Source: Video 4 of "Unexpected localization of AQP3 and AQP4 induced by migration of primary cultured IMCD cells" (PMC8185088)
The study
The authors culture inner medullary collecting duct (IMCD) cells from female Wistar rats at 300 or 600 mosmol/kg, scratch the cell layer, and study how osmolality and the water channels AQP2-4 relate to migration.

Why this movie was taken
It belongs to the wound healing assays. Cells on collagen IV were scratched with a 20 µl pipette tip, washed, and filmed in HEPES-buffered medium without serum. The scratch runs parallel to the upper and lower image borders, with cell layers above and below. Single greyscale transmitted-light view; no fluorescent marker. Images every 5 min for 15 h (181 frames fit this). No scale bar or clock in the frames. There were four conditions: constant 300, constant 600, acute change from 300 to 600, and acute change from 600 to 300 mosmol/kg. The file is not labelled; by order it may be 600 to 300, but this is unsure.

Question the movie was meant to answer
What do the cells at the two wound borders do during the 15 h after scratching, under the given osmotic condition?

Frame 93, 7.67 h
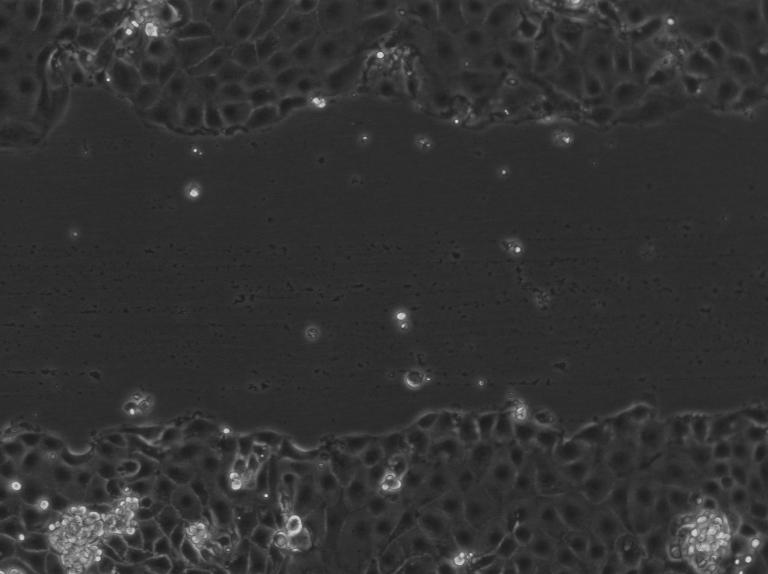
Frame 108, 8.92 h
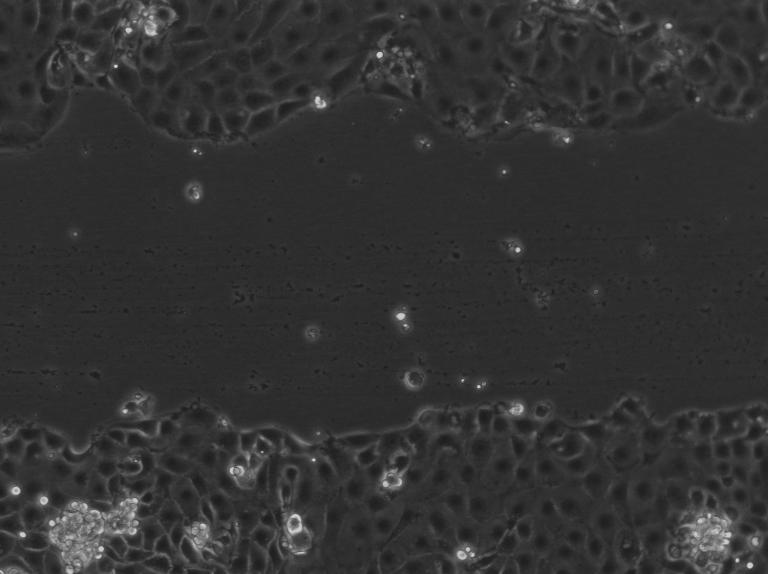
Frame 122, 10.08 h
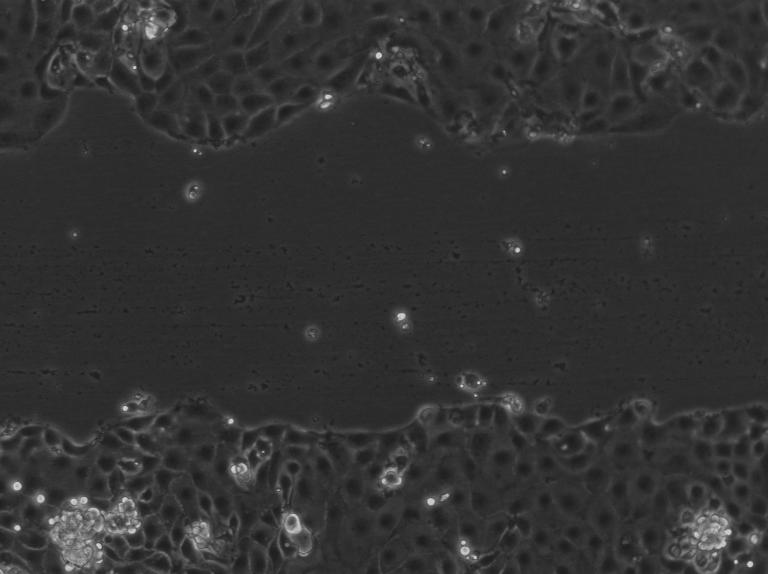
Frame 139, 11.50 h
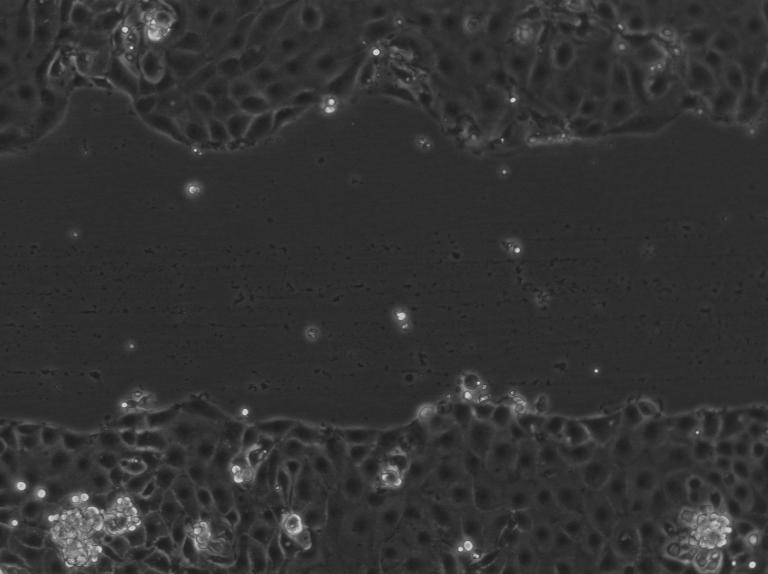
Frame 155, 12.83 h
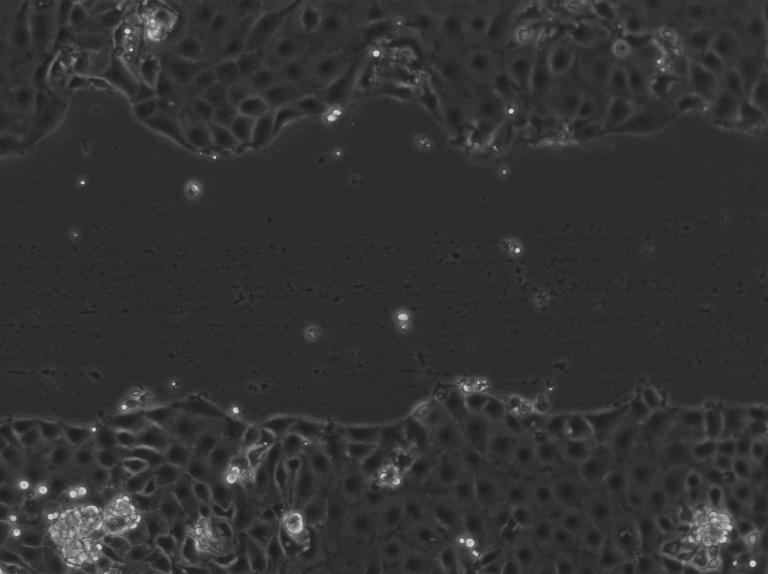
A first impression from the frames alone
Advancing fronts stop where they meet bodies already attached in the gap. Seen: the first upper lobe tip reaches a small body that had sat in the gap for hours (about 9 to 10.7 h), then stays there to 15 h. The next upper lobe overtakes attached bodies from about 8 h, gains a granular band along its front, and then nearly stops. In the lower sheet, the margin reaches the two-part body at about 9 to 10.5 h and stays beside it to 15 h, neither clearly covering nor incorporating it, while the notch next to it fills. Inference: contact with remnants, or with a poorly spread cell, may locally switch off protrusion (contact inhibition) or block traction, so late stalling could be partly a patchwork of local encounters. Caveat: overall slowing began before most of these contacts, so they may coincide with a general decline.

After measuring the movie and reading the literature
Debris contact does not generally stop the sheet
Healing kidney cell edges slowed around 8 to 11 hours whether or not they touched stray bodies, so contact is not shown to stop them, although at one of three bodies the edge stayed still afterwards while neighbouring edge crept on.

What speaks against a simple dismissal comes first. At one of the three bodies, the two-part body in the lower sheet, the border stays still from 12 to 15 h (0.0-0.3 px/h on four traced columns), while the body-free tip next to it creeps at 1.0-3.0 px/h. Other clean lower stretches chosen for earlier speed did not slow at 10 h (0 of 8). My first lower control was biased by how I chose it, and some of its columns were distorted by floating bodies, so I have withdrawn it.

The general claim, that fronts stop because they meet attached bodies, still does not hold. On the first upper lobe the border bends to a slower course at about 8 h and only meets the small body at about 10 h. Its slowing (4.0 to 2.5 px/h) is matched or exceeded by 10 of 21 clean, previously fast stretches of the upper borders, which also means that slowing is patchy rather than uniform. The bright part of this body later comes loose and drifts along the edge. On the second lobe contact comes at about 8.9 h; the body turns granular and merges into the margin at 9.7 h. The flank beside it continues at 5-7 px/h to 11 h and slows only then. An apparent speeding-up at contact may come from the outline jumping onto the body, so I no longer use it. So contact and slowing are out of step at 2 of 3 sites.

At the third, the body-free lobe tip stalls at about 9.5-10.5 h, no later than the columns under the body at about 10.5-11.5 h. Onset therefore needs no contact, but the longer hold may. The body's upper part shifts about 3 px with the front. Adjacent cells are coupled, so the tip is an imperfect control.

In the other movies, 0 of 3 show a clear contact stop. Video 3 has one body overrun without a pause, Video 2 one encounter where slowing comes first, and Video 1 barely moves.

Seen here are positions and times for three bodies in one field. Why the border slows is untested, and the decisive experiments cannot be done on this file. The paper gives endpoint speeds only; Figs 4-9 and the supplement legends show no contact analysis. Slowing of scratch closure with time is known, nearest in endothelium (PMC8064576). What remains new is one prolonged local stall, a lead rather than a finding.

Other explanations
1) Contact inhibition or traction block. For: all 3 contacts fall within the slowing period; lower body uncovered, front at 0.0-0.3 px/h after 12 h against 1.0-3.0 at the adjacent tip. Against: timing mismatch at 2 of 3; body-free stalls; Video 3 overrun. As general cause about 8%; as local prolongation at the lower body about 30%.
2) Swept debris loading or hiding the thin edge. For: dark granular lines ride on fronts here and in Video 3. Against: x=160 stalls with a clean edge. About 12% as contributor; not tested.
3) Segmentation artefact. For: body halos do distort automatic fronts and spoiled two of my first comparisons. Against: raw kymographs show the bends. Under 5% for the bends themselves.

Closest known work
Nearest opened: PMC8064576 (passages). Same: scratch closure has a fast, then a slow phase with no obstacle invoked. Differs: endothelium, 2% serum, break within 5 h. What is left as new: at most the single longer hold at one attached body, untested.
PMC7991799 (passages): closure non-linear in the first 12 h for several lines; floating debris named as a segmentation problem. Differs: no contact timing.
PMC7723264 (passages): keratinocytes bypass hair follicles without altering overall directionality. Differs: in vivo, fixed tissue obstacles.
PMC5990758 and PMC8918985: abstracts only, on density and on poorly adherent followers.

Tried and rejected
Same-window 'fast block' controls: selection bias and contaminated lower columns; replaced by earlier-window preselection on clean columns. Lower-body speeds from segmentation: the outline jumps onto the body from about 4 h; replaced by anchored kymograph traces. Free ridge tracing: failed on several columns. Automatic contact times: early because of halos. Per-block breakpoints: noisy. Template tracking of the lower body: scores down to 0.56, centroid used instead. Condition of the movie from Fig. 4: no convincing match. Searches for debris altering front speed: no direct match.

